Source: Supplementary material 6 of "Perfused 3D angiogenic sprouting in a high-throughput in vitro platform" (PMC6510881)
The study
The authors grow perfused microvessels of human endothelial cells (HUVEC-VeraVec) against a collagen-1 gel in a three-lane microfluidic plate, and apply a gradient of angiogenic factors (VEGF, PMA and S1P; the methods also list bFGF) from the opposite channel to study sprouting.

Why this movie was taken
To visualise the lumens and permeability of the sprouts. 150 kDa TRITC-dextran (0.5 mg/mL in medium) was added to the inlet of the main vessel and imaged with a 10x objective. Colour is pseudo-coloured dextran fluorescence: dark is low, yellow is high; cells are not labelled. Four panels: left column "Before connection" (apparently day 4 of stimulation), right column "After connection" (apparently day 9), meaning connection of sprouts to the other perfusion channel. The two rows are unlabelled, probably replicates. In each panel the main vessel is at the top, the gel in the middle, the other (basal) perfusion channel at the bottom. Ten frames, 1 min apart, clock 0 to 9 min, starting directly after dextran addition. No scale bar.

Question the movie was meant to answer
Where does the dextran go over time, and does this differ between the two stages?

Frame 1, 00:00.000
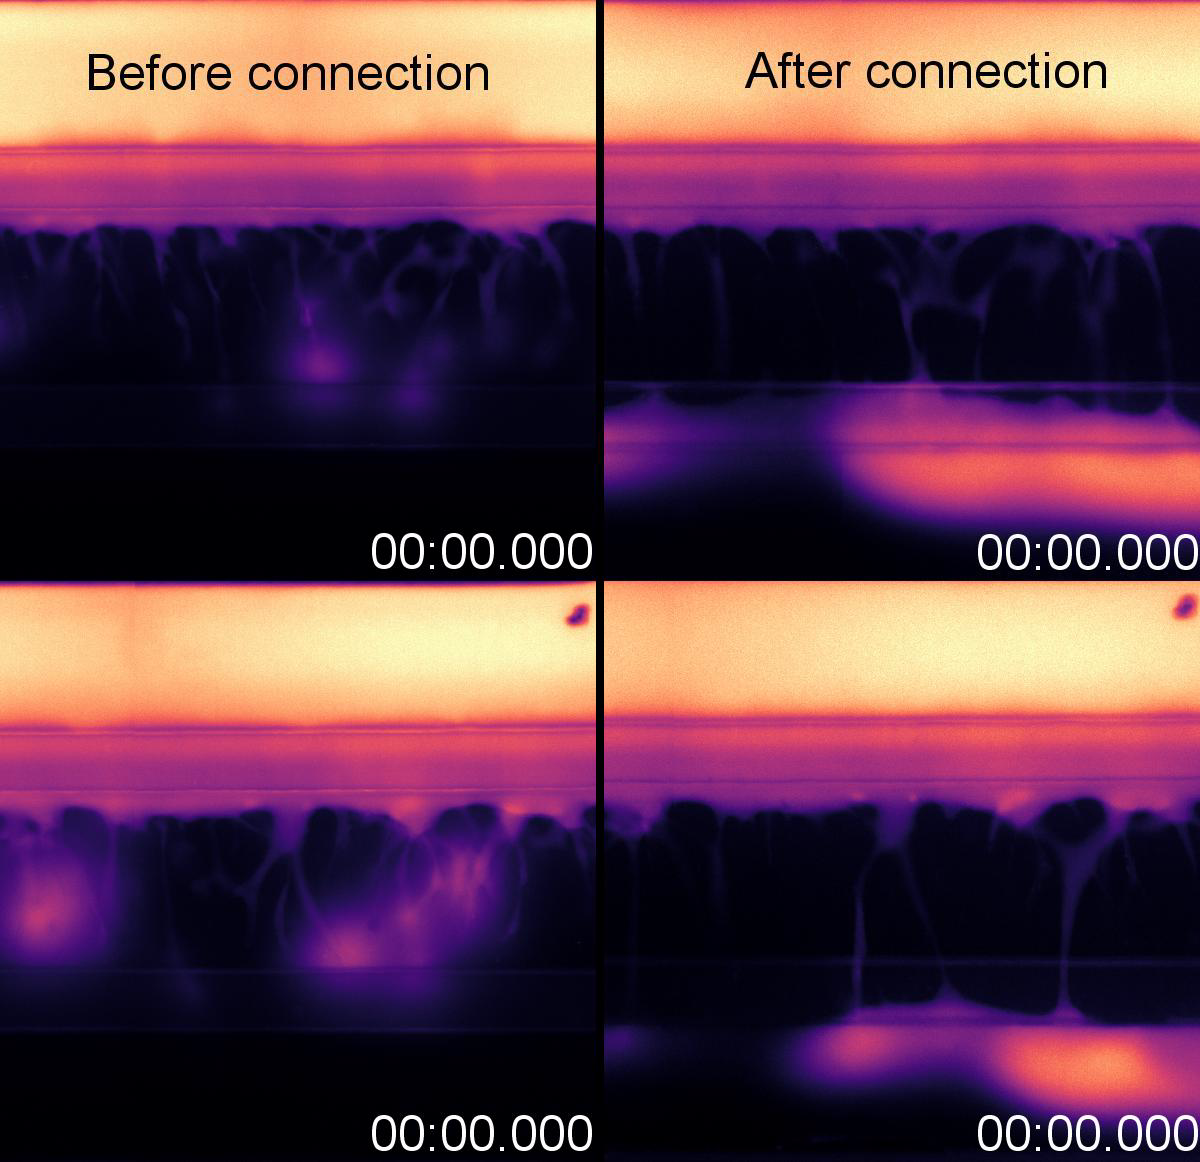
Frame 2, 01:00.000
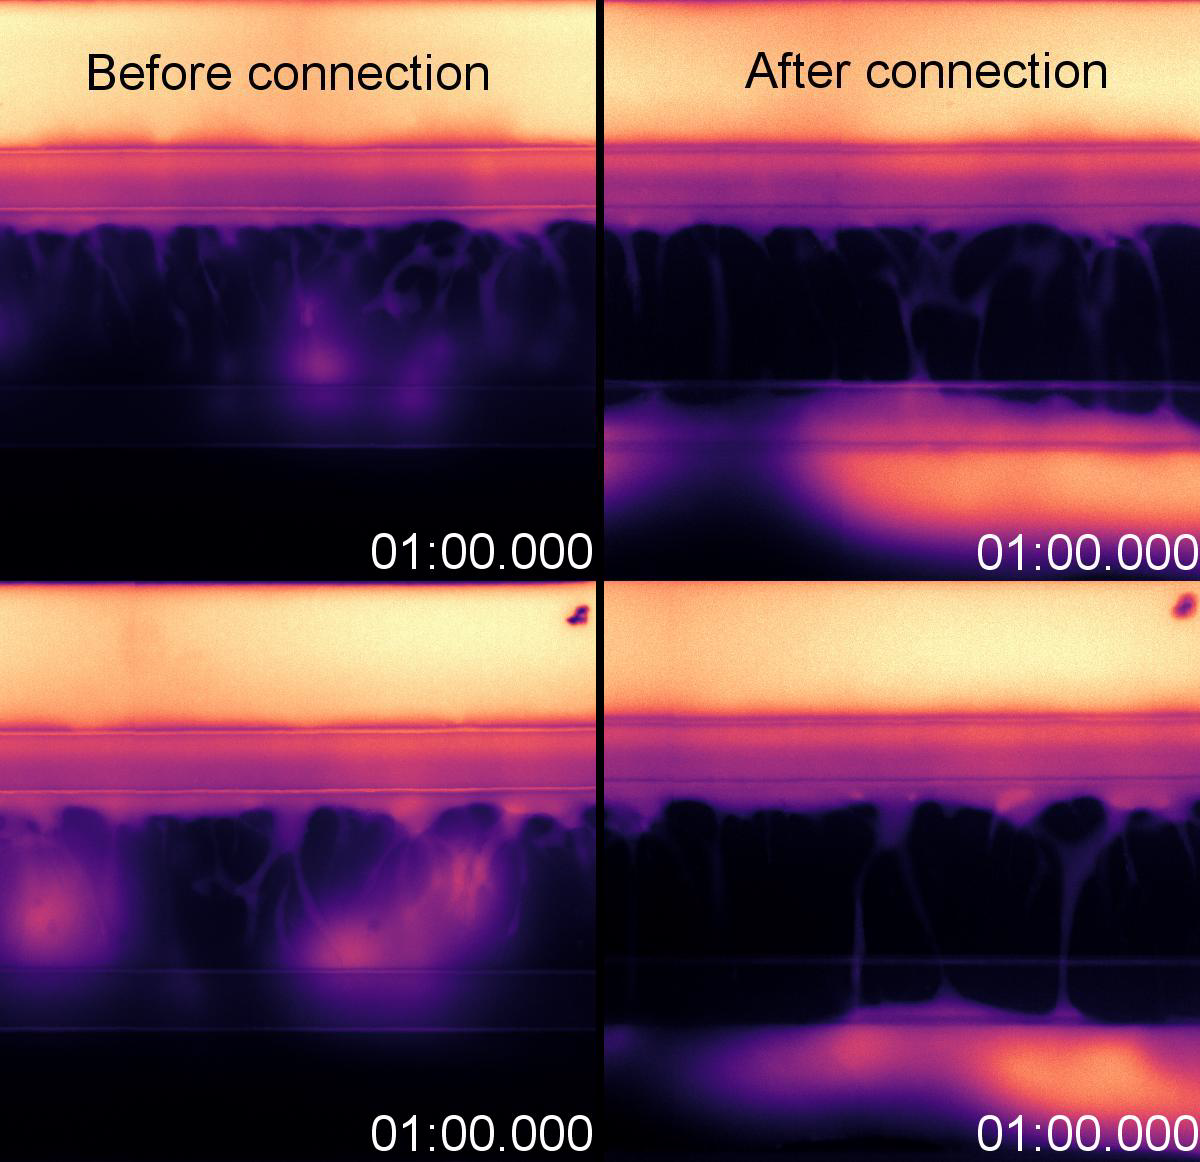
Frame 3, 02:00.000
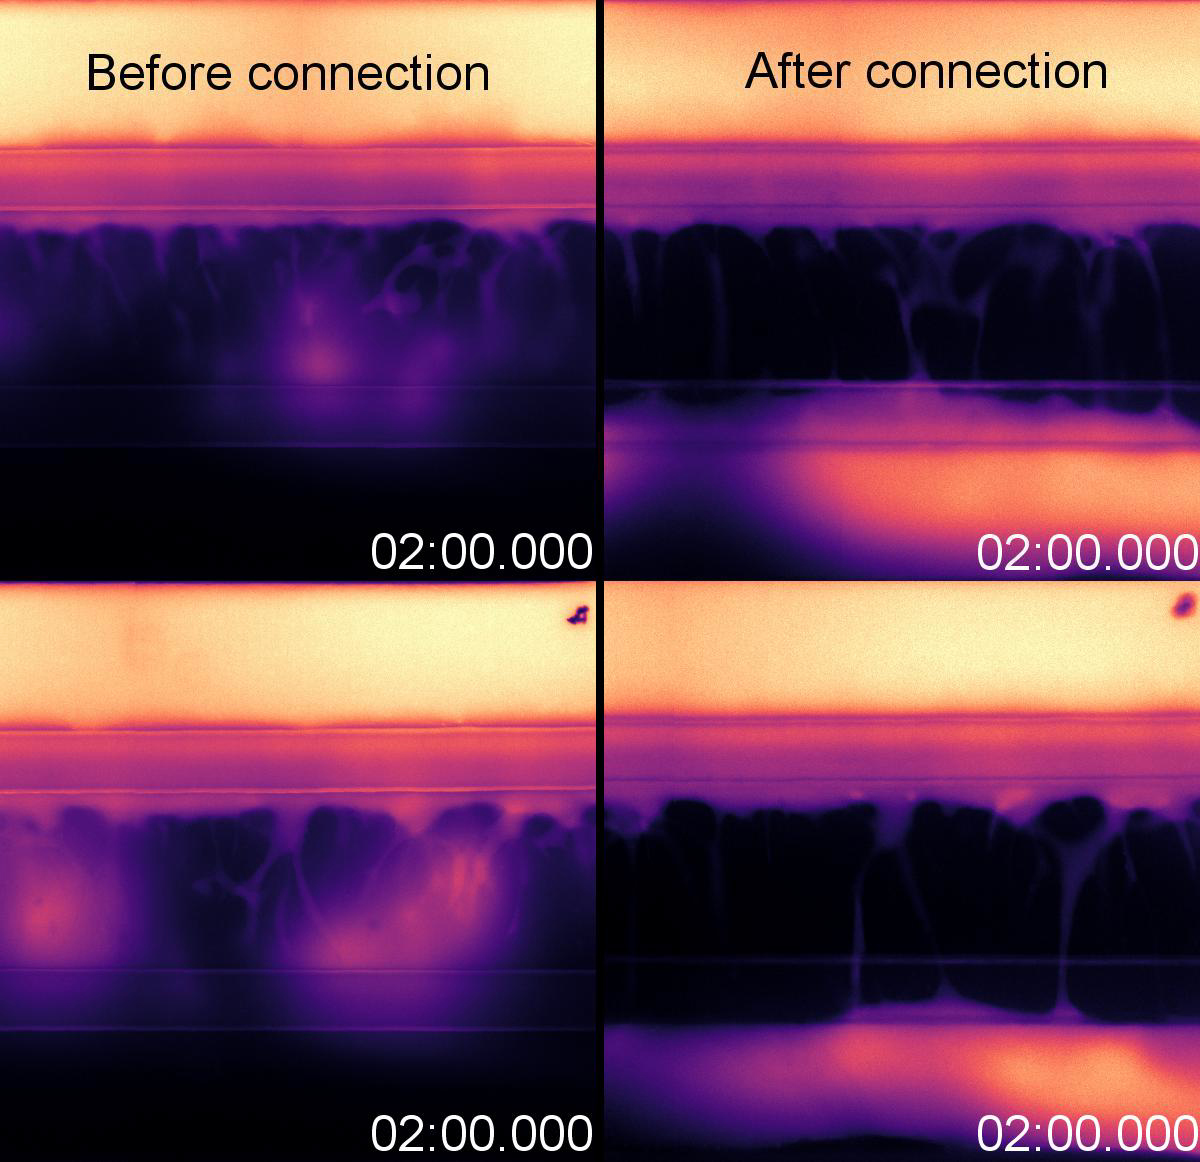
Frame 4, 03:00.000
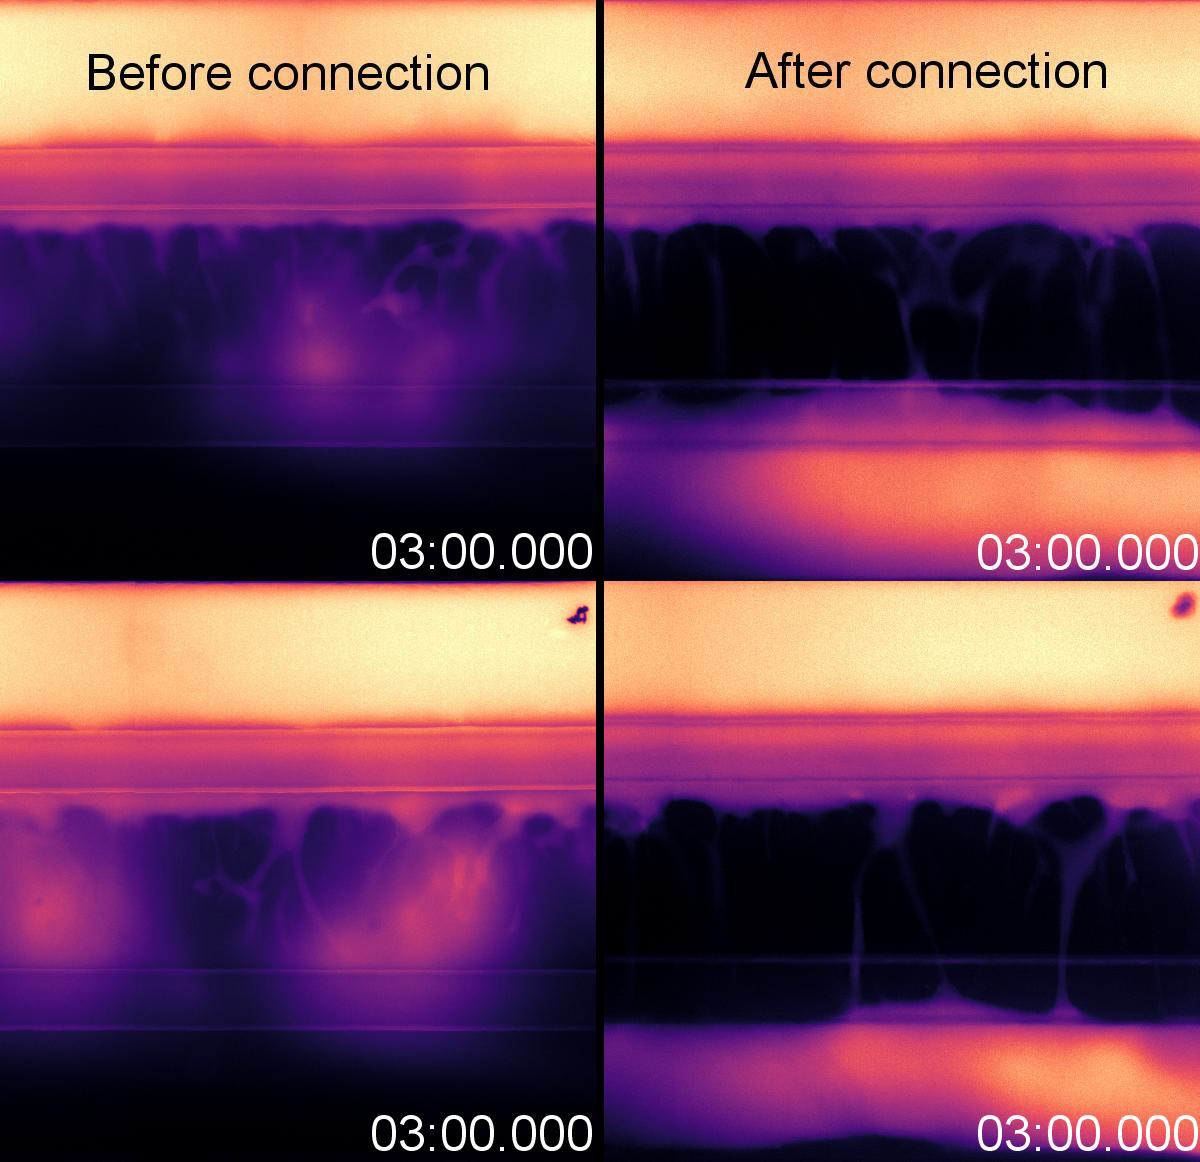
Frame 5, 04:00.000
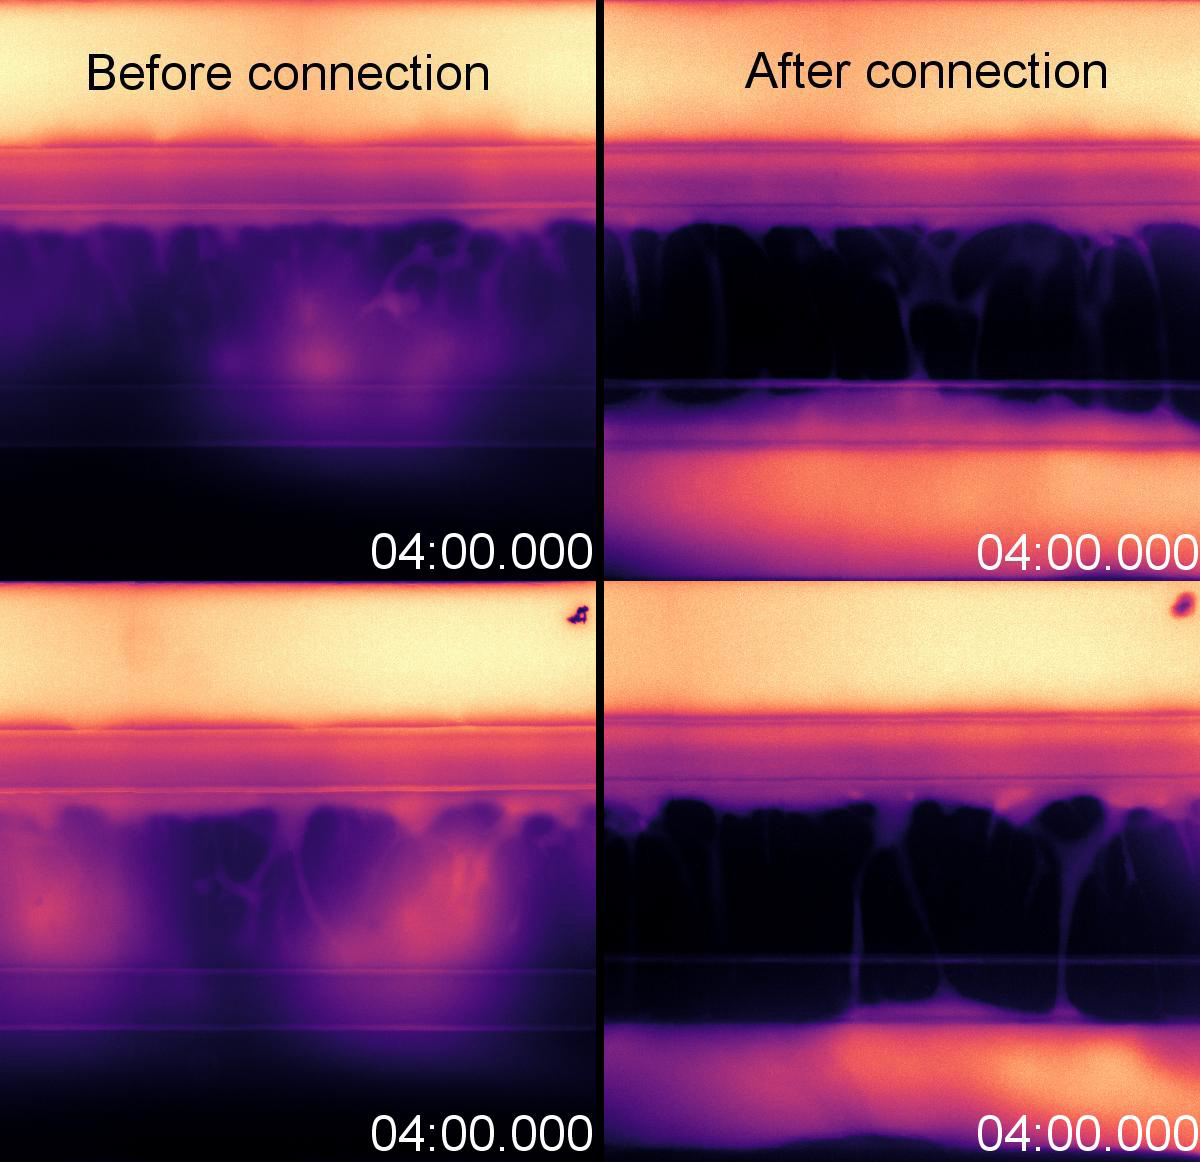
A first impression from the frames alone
Blind-looking sprouts at the later stage show no leak clouds. Seen: besides the spanning sprouts, faint tracer-filled branches and stubs appear to end within the collagen, and the central collagen around them stays dark for nine minutes. Before connection, sprouts of similar reach sit in growing clouds. Inference: this bears on the main ambiguity, outlet versus maturation. A blind sprout has no outlet of its own. If its tip does not leak, either its wall and tip have sealed, or connection elsewhere has lowered the pressure across the whole network. The notes treat only the spanning sprouts.

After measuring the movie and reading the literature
Dead-end sprouts seem leak-free after others connect
After some lab-grown vessel sprouts connect to a second channel, 14 of 14 short sprouts that seem to dead-end in the gel show no dye cloud of their own in the first three minutes, but the short sprouts we compared before connection had no cloud of their own either, and it is unproven that the later ones are truly dead ends.

Whether these stubs are truly blind, and what pressure they carry, cannot be tested here: there are no stacks and no pressure readings.

When dextran enters the parent vessel before any sprout has crossed, bright clouds surround some tips and the gel between them brightens. After crossing, tracer runs through spanning sprouts into the basal channel. The first reader noticed that sprouts seeming to end inside the gel also lack clouds then.

That is there for the first three minutes: 14 of 14 picked tips have no cloud of their own (excess at most 6 levels) and change by -5 to +2 levels. Artificial clouds added at those tips are recovered. Fainter haze could be hidden, since the later panels darken by about four levels and partly clip.

The stronger wording does not hold. Only 9 of 14 tips stay at or below 20 levels to the end; haze entering from the edges reaches the other five. Its source is outside the view. Some ends may not be ends: of 13 tested, one clearly continues towards the far side and two weakly, while one that I took by eye to continue was not supported.

The comparison with earlier sprouts cuts both ways. Before connection, own clouds belong to 11 of 16 tips at least 96 pixels deep but 0 of 5 shallower ones; the later stubs are nearly all shallow, 0 of 13, with one deep, 0 of 1. At matched depth the absence of own clouds is thus not new. Yet all five shallow early tips sat in haze rising 16-40 levels, and none of the 13 later ones did, and broad early clouds also occur at 66-70 pixels. Clearly the gel as a whole fills less after connection.

I slightly favour selection: the strongly leaking tips were the long ones, which connected or regressed, leaving short branches. General tightening of the endothelium is almost as likely and may act as well. Lower pressure is possible, but a stub off the parent vessel still feels that vessel's pressure, and the basal channel keeps filling after frame 1. Day 4 versus day 9 is confounded with connection, so outlet and maturation are not separated.

The paper reports leaky tips before, tight sprouts after, and retraction of unconnected ones; Fig. 4d shows the same stubs without discussing them. Another chip study reports leak-free flow through connected sprouts. What is left is a small observation on apparent stubs in two panels, weak as evidence.

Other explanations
A. General barrier maturation, blind branches and parent wall included (about 37%). For: gel mean rises +24 and +32 levels in three minutes before, and falls 2-3 after; 5 of 5 versus 0 of 13 short tips in rising haze; the authors infer maturation. Against: no junction staining or permeability at day 9; day 4 versus day 9 is confounded with connection; late edge haze reaches 5 of 14 tips.

B. Lower drive across the wall once an outlet exists (about 18%). For: basal channel already filling in frame 1 and continuing (A1 61 to 201, A2 50 to 195). Against: a stub opening off the parent vessel still feels parent pressure; only raised gel or basal pressure, or levelled wells, would cut its drive; continuing filling suggests some head remained early (inference). Supp. Fig. 1 shows only that well volumes reshape gradients. No pressure measured.

C. Display floor or focus hiding haze (about 5%). For: ~4-level fall and clipping. Against: injected amplitude 5-10 recovered; edge haze is visible in the same panels.

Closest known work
Nearest: PMC6510881 (source, opened): same data; leaky tips before, tight sprouts after connection, pruning of unconnected sprouts. Left as new: only that apparent stubs which did not cross also lack own clouds in minutes 0-3 (14 of 14).
PMC8876009 (opened at passages): sprouts crossing a fibrin channel carry 70 kDa dextran into the opposite channel without perivascular leakage; connected sprouts only in the passages read.
PMC7370283 (passages) and PMC10745376 (passages): related perfused angiogenesis assays; the search words found no dextran leak data.
PMC4401649 and PMC4401640 (abstracts only): vessel pruning by lumen collapse and cell rearrangement in vivo; relevant to the fate of stubs, not their leakage.

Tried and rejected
Inferno inversion (poor fit). Stub filling rate as a test of dead ends: steady in some, rising in others near the edge haze, not decisive. Frame 1-to-4 tip-minus-ring growth as a leak score: fails at obvious clouds because they broaden into the ring, so frame-1 excess and absolute rise were used. Path test for continuation: clear for 1 of 13, against my by-eye call for A1 805, with no positive control. Fisher test on all tips (11/21 vs 0/14, p=0.0009) not relied on: hand-picked, not independent, and confounded by depth. Searches on blind-ended permeability and transmural pressure found nothing closer.

